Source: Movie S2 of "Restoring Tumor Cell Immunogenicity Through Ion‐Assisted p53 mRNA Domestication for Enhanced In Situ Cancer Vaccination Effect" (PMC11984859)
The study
The authors build a nanoparticle, PRIZE, carrying p53 mRNA, zinc ions and the photothermal dye ICG, and test in mouse tumour cells and tumour-bearing mice how it affects tumour cells and immune responses to them. 4T1 is a p53-deficient mouse breast cancer line.

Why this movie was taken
It is part of a cell culture test of T cells. 4T1 cells were treated with PRIZE plus near-infrared laser (43 °C, 5 min) and co-cultured with bone marrow-derived dendritic cells from BALB/C mice; those dendritic cells were then co-cultured with CD8+ T cells. The T cells, labelled with CellTracker DiI dye (red), were placed with 4T1 cells, which carry no stated label. Single panel: red fluorescence over a grey transmitted-light image. The text mentions a period of 5 h; frame interval and scale are not given, and no clock or scale bar is visible in the two frames seen. That this is the PRIZE plus laser condition comes from the text, not from a label.

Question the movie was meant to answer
How do the labelled T cells and the 4T1 cells behave over time when cultured together?

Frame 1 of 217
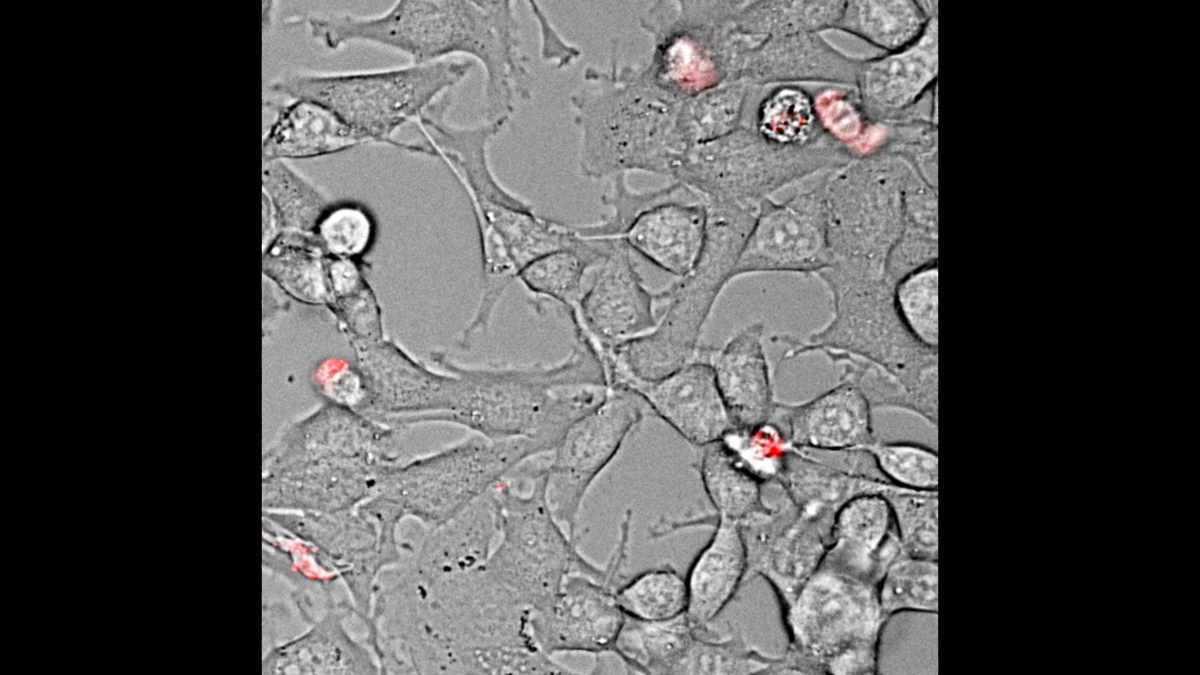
Two populations share this dish: adherent 4T1 carcinoma cells as potential targets, and CD8+ T cells carrying the membrane dye DiI. The dye identifies T cells but does not report activation or killing. In other systems, a CD8+ T cell crawls over its targets, and when its receptor recognises peptide on MHC class I it stops, forms a synapse and delivers perforin and granzymes; the target then typically rounds up, blebs and detaches. The experiment asks whether T cells primed by dendritic cells that met PRIZE-treated tumour cells do this to 4T1.

At the start most 4T1 cells look viable, since they are flat and spread, with clear nuclei and nucleoli, thin protrusions and contacts with neighbours. Only a handful of DiI-positive cells or bodies are present, so effectors are locally scarce. One strongly labelled body sits where several tumour cells meet. A small cell with DiI on only one side touches a 4T1 margin; it may be polarised, or a labelled T cell may be pressed against an unlabelled small cell, because the pale part is as large as the labelled one. Near an elongated labelled cell lies a round, coarsely granular cell with DiI specks, probably dying, but it could be a T cell or a tumour cell that took up labelled debris. Contact alone does not show recognition. One unlabelled cell beside the largest gap is already fully round and another at the field edge partly so; either might be dividing or detaching.

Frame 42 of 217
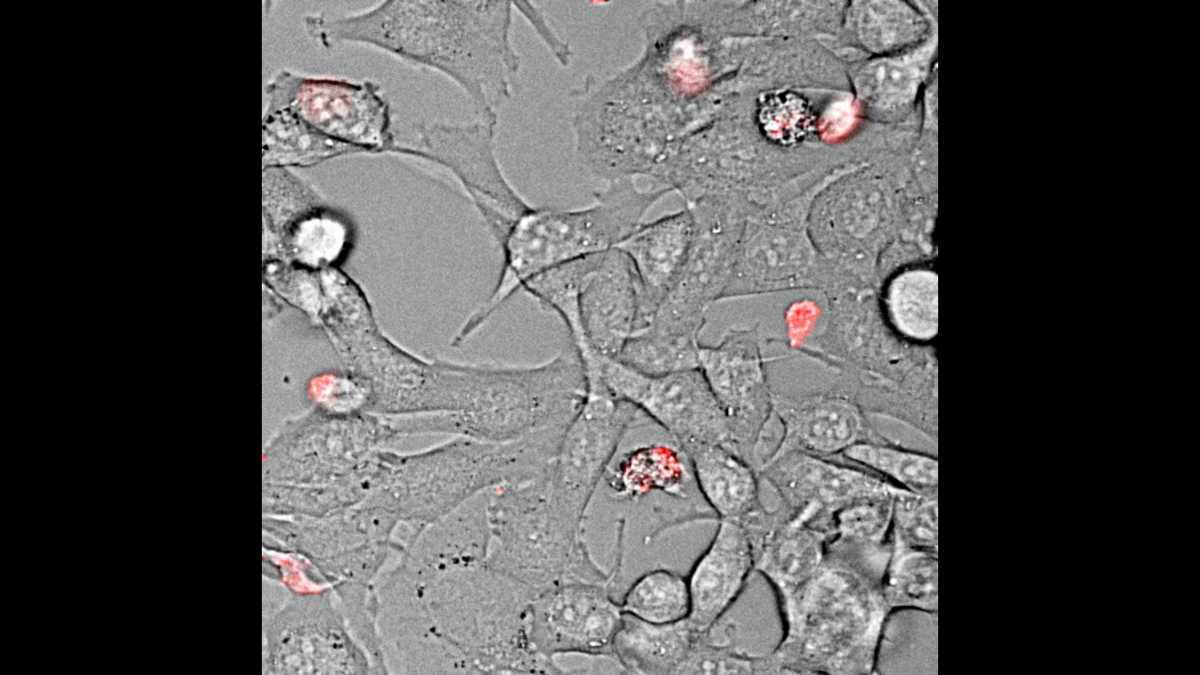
The DiI-labelled cells have redistributed over a 4T1 layer that remains largely intact, so there is movement and contact but no clear killing yet. The first image is held unchanged until this one replaces it, so paths between the two are inferred, not seen. A pear-shaped labelled cell has appeared in a gap between tumour cells, its tapered end suggesting a crawling T cell with a trailing uropod. The labelled cell beside the round granular body has shortened and rounded but stays in contact, which fits either a pause or a loss of polarity. The labelled body where tumour cells met is gone; a ragged, granular one now sits in a nearby gap, possibly the same body and perhaps a dying cell.

One flat 4T1 cell has pulled in its broad sheet and become compact, with a T-cell-sized patch of diffuse DiI over it, probably a T cell above or below focus, although dye transfer is possible. The 4T1 cell at the field edge that was partly round has now rounded up fully without visible label, so division is as plausible as injury, and the one that was round from the start is still round. Neighbours still extend and reshape protrusions, which argues against general toxicity.

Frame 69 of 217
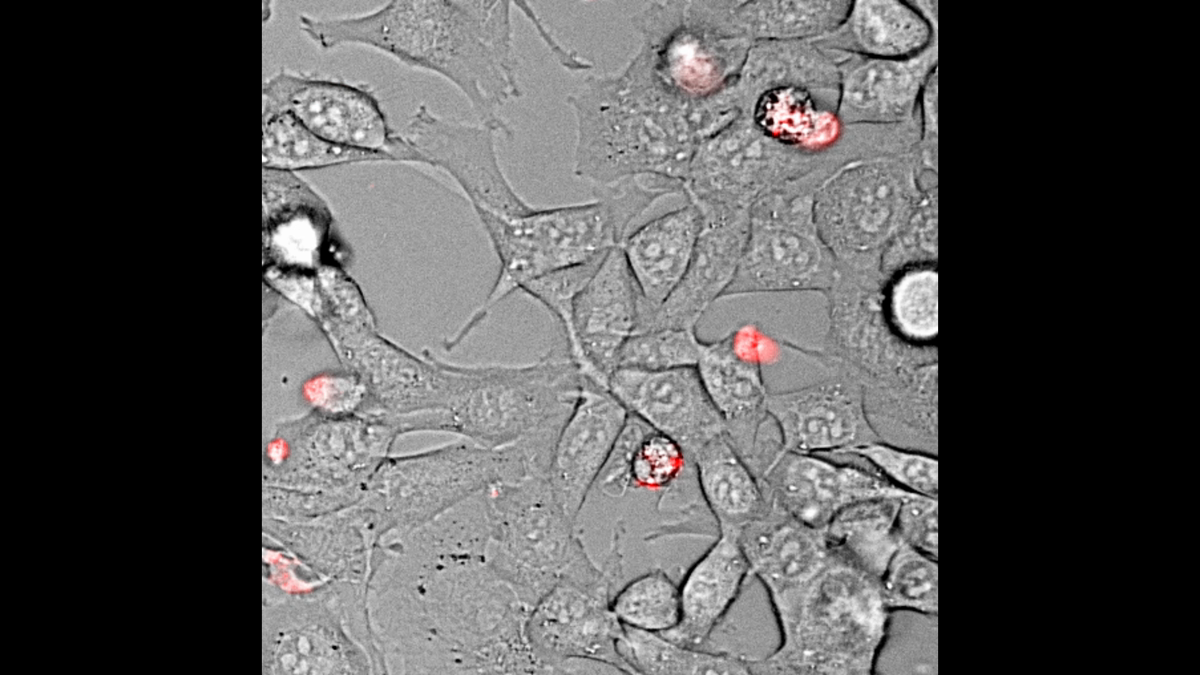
Compared with the previous still, some T cells have moved and others have stayed, while most 4T1 cells remain spread and attached. The pear-shaped T cell now lies a little over its own length away, across its gap on a tumour-cell margin, and a small labelled cell or fragment has entered from the edge. In contrast, the T cell with DiI on one side keeps its place beside a 4T1 cell, as a stable contact would, although poor motility would look the same. The round granular body carries more DiI specks and now overlaps its labelled companion, so dye or material may be passing between them, or the two may only be stacked.

The DiI haze has left the compact 4T1 cell, which keeps a clear nucleus and nucleoli. This favours a T cell passing over or under it rather than dye transfer, and shows that the encounter was not lethal so far.

The strongest hint of injury is the unlabelled 4T1 cell that has been round since the start, whose smooth outline has become irregular with a bulge at its side. It may be blebbing as it dies, but dividing cells bleb too, and no T cell is visibly attached. The 4T1 cell that rounded up at the field edge stays smooth. The ragged labelled body has rounded up against a neighbour, so its fate remains open.

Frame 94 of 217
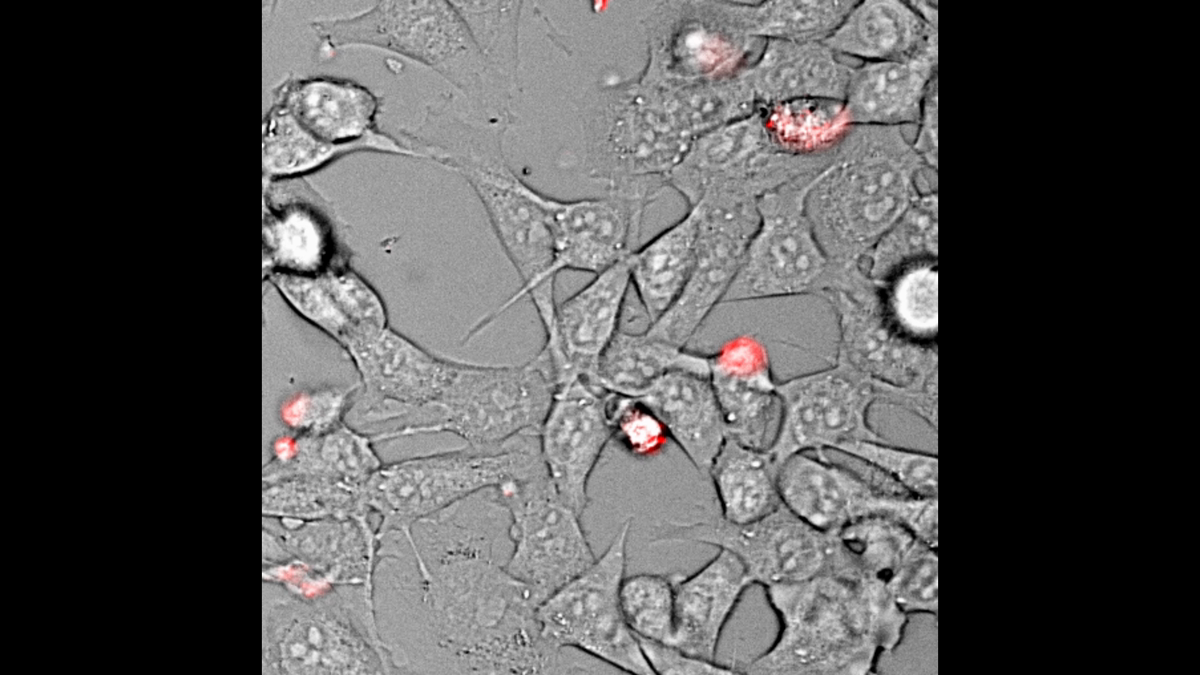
The labelled cells have changed place little since the previous still, and I see no 4T1 cell clearly dying. The pear-shaped T cell has shifted by only about a third of its length and has rounded up on the margin of the tumour cell it had reached. Loss of its tapered form fits a crawling T cell that has stopped, perhaps on recognising antigen, but the dye cannot show a synapse and excursions between two stills would be missed. Its partner stays attached, with some internal detail still visible. The T cell with DiI on one side also remains beside its 4T1 cell, slightly shifted, and the small labelled body that came in from the edge now sits close to it.

The granular round body and its labelled companion now form one elongated, speckled mass wedged between tumour cells; overlap, fusion or uptake of a dying cell would all fit. The ragged body has become compact and moved into a corner between 4T1 cells.

The 4T1 cell that has been round since the start has lost its obvious bulge, which weakens my earlier hint of death; it has not visibly divided either, and neither has the rounded cell at the field edge. Neighbouring 4T1 cells keep remodelling their edges and protrusions.

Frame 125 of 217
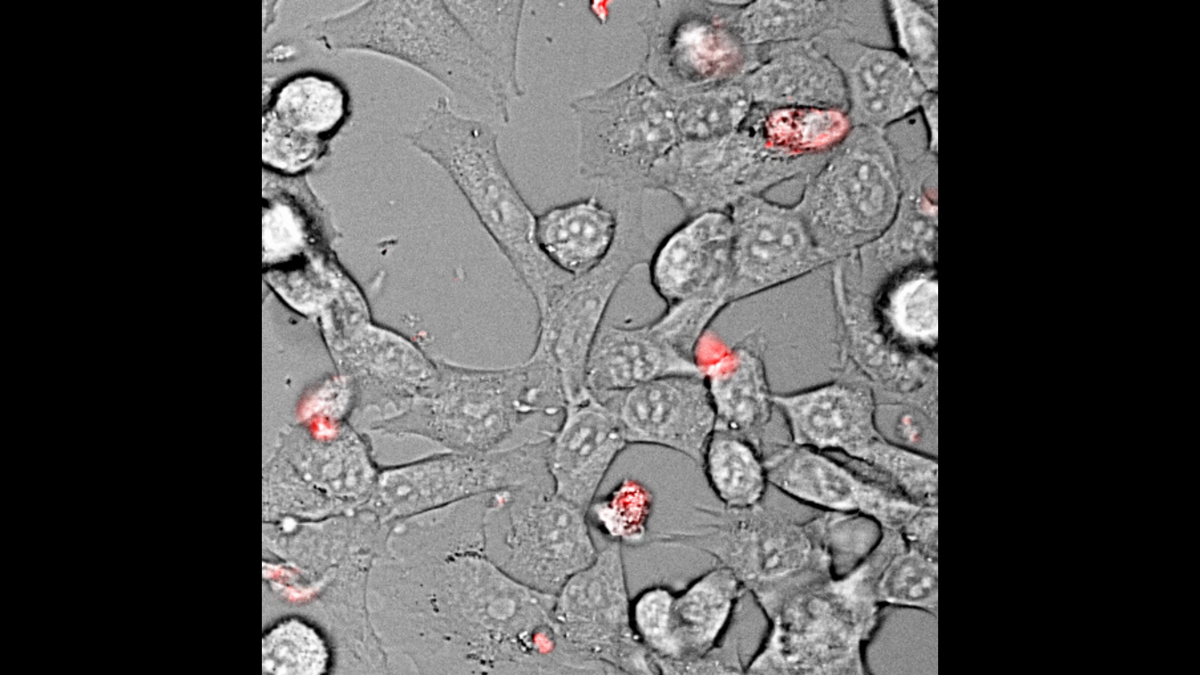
Several 4T1 cells have given up their spread shape, although the layer as a whole has not opened: the cell-free area stays near a sixth of the field, as before. A cell in the centre has drawn in to a compact body with short spikes, probably retraction fibres. The earlier compact cell near the edge and the neighbour beside it have rounded up together, and others near the middle, lower edge and corner have thickened or rounded. Most have no DiI-positive cell attached, so direct killing cannot be assumed. Nucleoli are still clear in the central cell, arguing against both mitosis and advanced death there. The corner cell has lost its clear nucleus, so division or injury could explain it. Soluble T-cell factors, stress or normal shape cycling are other possibilities.

The T cell that had rounded on its target has slid a short way to the junction with a neighbour and become lobed, still touching the same tumour cell, which has narrowed but keeps internal detail. This looks like a mobile contact. The T cell with DiI on one side is still beside its own 4T1 cell, now overlapping the small labelled body, and that 4T1 cell keeps its nucleoli. A contact without death does not exclude hits: in other solid tumour cells single T-cell contacts often cause only sublethal, repairable damage, which kills when several add up (PMC8410835).

The ragged labelled body has crossed its gap, now with an unlabelled granular part, perhaps dying material.

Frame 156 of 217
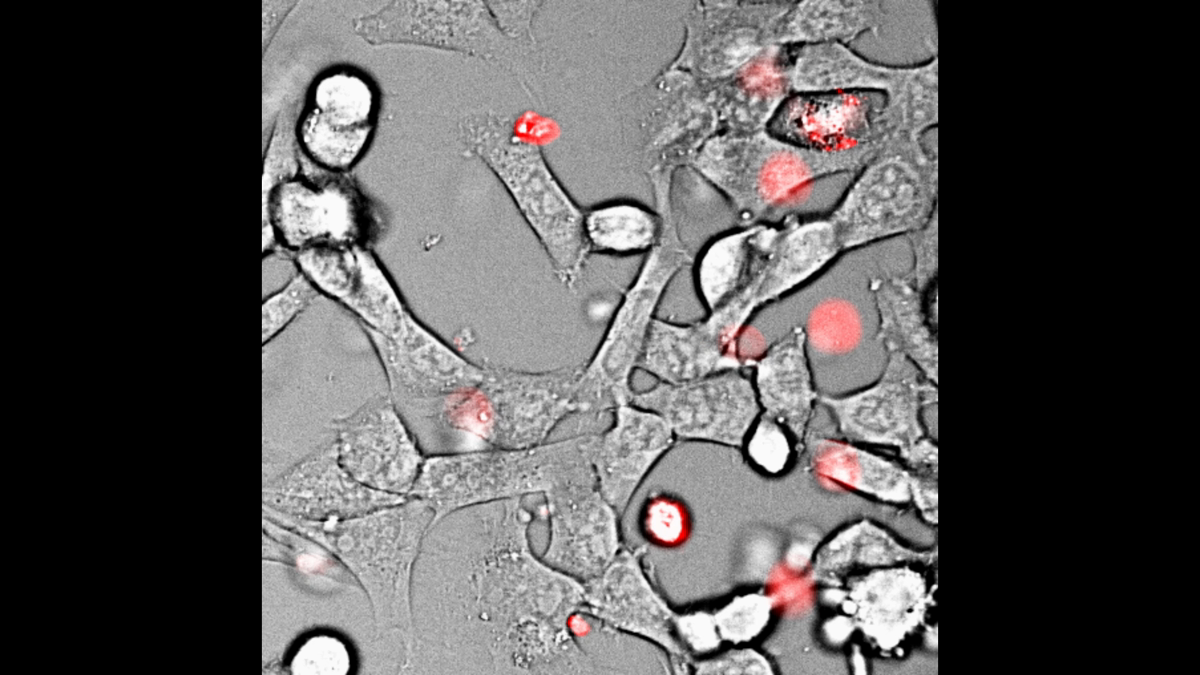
More T cells have reached this patch, the 4T1 layer is opening, and injury is now convincing. Four or five labelled cells are new. Cell-free space has grown from about a sixth to about a quarter of the field as tumour cells retract and round. The field itself has shifted by some 7% of its width, but the new T cells and wider gaps lie within the shared area. In the lower corner, a spread tumour cell has become a thick, rough body surrounded by round blebs, and the flat cell beside it no longer covers its place, leaving a gap; whether it detached or drew in is unclear. This looks like apoptosis-like contraction. A DiI-positive cell sits at this site, so killing by contact is plausible, but its attack was not seen and its focus lies above the layer. Several other new labelled cells are similarly blurred discs, probably settling or loosely attached T cells, so overlap need not mean contact.

Damage remains patchy. The T cell with DiI on one side has left the 4T1 cell it had been beside since the start, and that cell is still spread with a visible nucleus, so prolonged proximity did not kill it. A blurred labelled disc over a neighbour may be the same T cell. An elongated 4T1 cell stays spread with a sharply focused T cell now at its tip, and the cell long touched by the mobile T cell is still attached.

The central compact cell has become barrel-shaped and lost visible nucleoli. That reopens mitosis, though contraction before death also fits. The ragged labelled body is now smooth and round, its viability unclear.

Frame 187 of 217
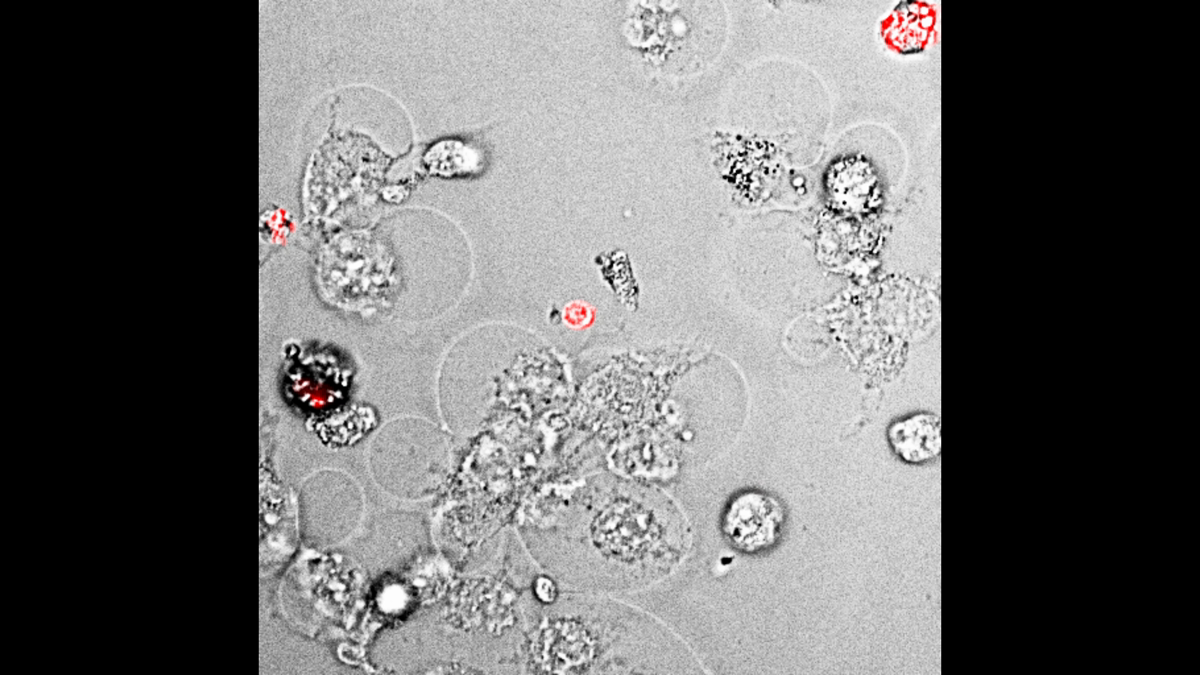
Nearly every 4T1 cell in view is now dead or dying, and the death looks lytic. The tumour cells have shrunk to coarse, granular remnants, many beside or inside large, thin, clear balloons of membrane. Such balloons form when the plasma membrane loses its cortical anchorage and water enters a cell that can no longer control its ions. Secondary necrosis after apoptosis would fit; so would gasdermin-driven pyroptosis, which granzymes can trigger in tumour cells that express enough gasdermin (PMC7794676). 4T1 cells are reported to be low in gasdermin E and did not undergo pyroptosis with etoposide (PMC9840172), so that route should not be assumed. Neither is identified here.

I cannot match any cell to the previous frame, so the movie has probably jumped to another field, perhaps also to a much later time. The pace of death, and the fate of the barrel-shaped cell, cannot be read across this gap.

Few DiI-positive bodies remain. One small cell with a labelled rim looks like a T cell; others are speckled and granular, so may be dying T cells or tumour cells holding labelled debris. Most ballooned cells have no T cell attached, so earlier hits, soluble factors or general culture toxicity all remain possible.

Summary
In principle, CD8+ T cells search over target cells and kill those whose antigen they recognise. The movie is seven still images, each held for 25-41 frames, so paths and speeds between them are not seen and the stated 5 h cannot be mapped onto frame numbers. At frame 1, a few DiI-labelled T cells or bodies lay among mostly flat, attached 4T1 cells. By frames 42-69, one T cell had entered and crossed a gap to a tumour-cell margin, while another kept its place. At frame 94 the crossing cell had rounded on its target; by frame 125 it had shifted along without visibly killing it, and several 4T1 cells had rounded, mostly without an attached T cell. By frame 156 four or five more labelled cells had arrived, many above the focal plane, cell-free space had grown from about a sixth to a quarter of the field, and a tumour cell in one corner was rough and blebbed. The T cell that had kept its place was gone, leaving its 4T1 neighbour spread. Frame 187 shows granular remnants and ballooned membranes, but no cell matches the earlier scene and borders and background differ, so it is probably a separate clip.

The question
Partly. T cells change place among 4T1 cells, change shape and are found beside the same tumour cell in successive stills: one in five (frames 1-125), another in four (frames 69-156). Both of those tumour cells survive while observed. This does not exclude hits, since single contacts with solid tumour cells can be sublethal and additive (PMC8410835). More T cells are present by frame 156, when local injury appears beside one of them, making contact killing plausible but unproven. Frame 187 shows widespread tumour-cell death, but the break before it prevents tracing that death to contacts or timing it. There is no comparison with untreated, laser-only or T-cell-free cultures, so the movie cannot show that PRIZE plus laser improved T-cell function. DiI reports identity, not activation or killing, and no death marker is named.

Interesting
First, the ballooned membranes at frame 187 suggest lytic death, either secondary necrosis or granzyme-triggered pyroptosis. I am confident of membrane failure, but not of the route; 4T1 is reported to be low in gasdermin E (PMC9840172), which makes pyroptosis less expected. Continuous imaging with annexin V and propidium iodide, gasdermin cleavage blots, perforin blockade and a T-cell-free control would separate these.

Second, 4T1 rounding is not a reliable sign of killing here. Two unlabelled cells stay round across stills up to frame 125 without clearly dying or dividing. The rounded pair with a flat interface near the field edge, and the one at the lower edge, trace back to neighbouring cells that were already separate, so they are not newly divided daughters. The barrel-shaped cell at frame 156 may still be in mitosis, with low confidence. A histone reporter with a caspase-3 dye would tell.

Third, the granular body gains DiI specks and overlaps its labelled companion at frame 69, forms one mass with it by frame 94, and an angular, speckled cell lies there at frame 156. A tumour cell or carried-over phagocyte may have engulfed T-cell material, or a T cell may be dying. Confidence is low. Confocal stacks with membrane-labelled 4T1 cells and a cytosolic T-cell marker would test this.

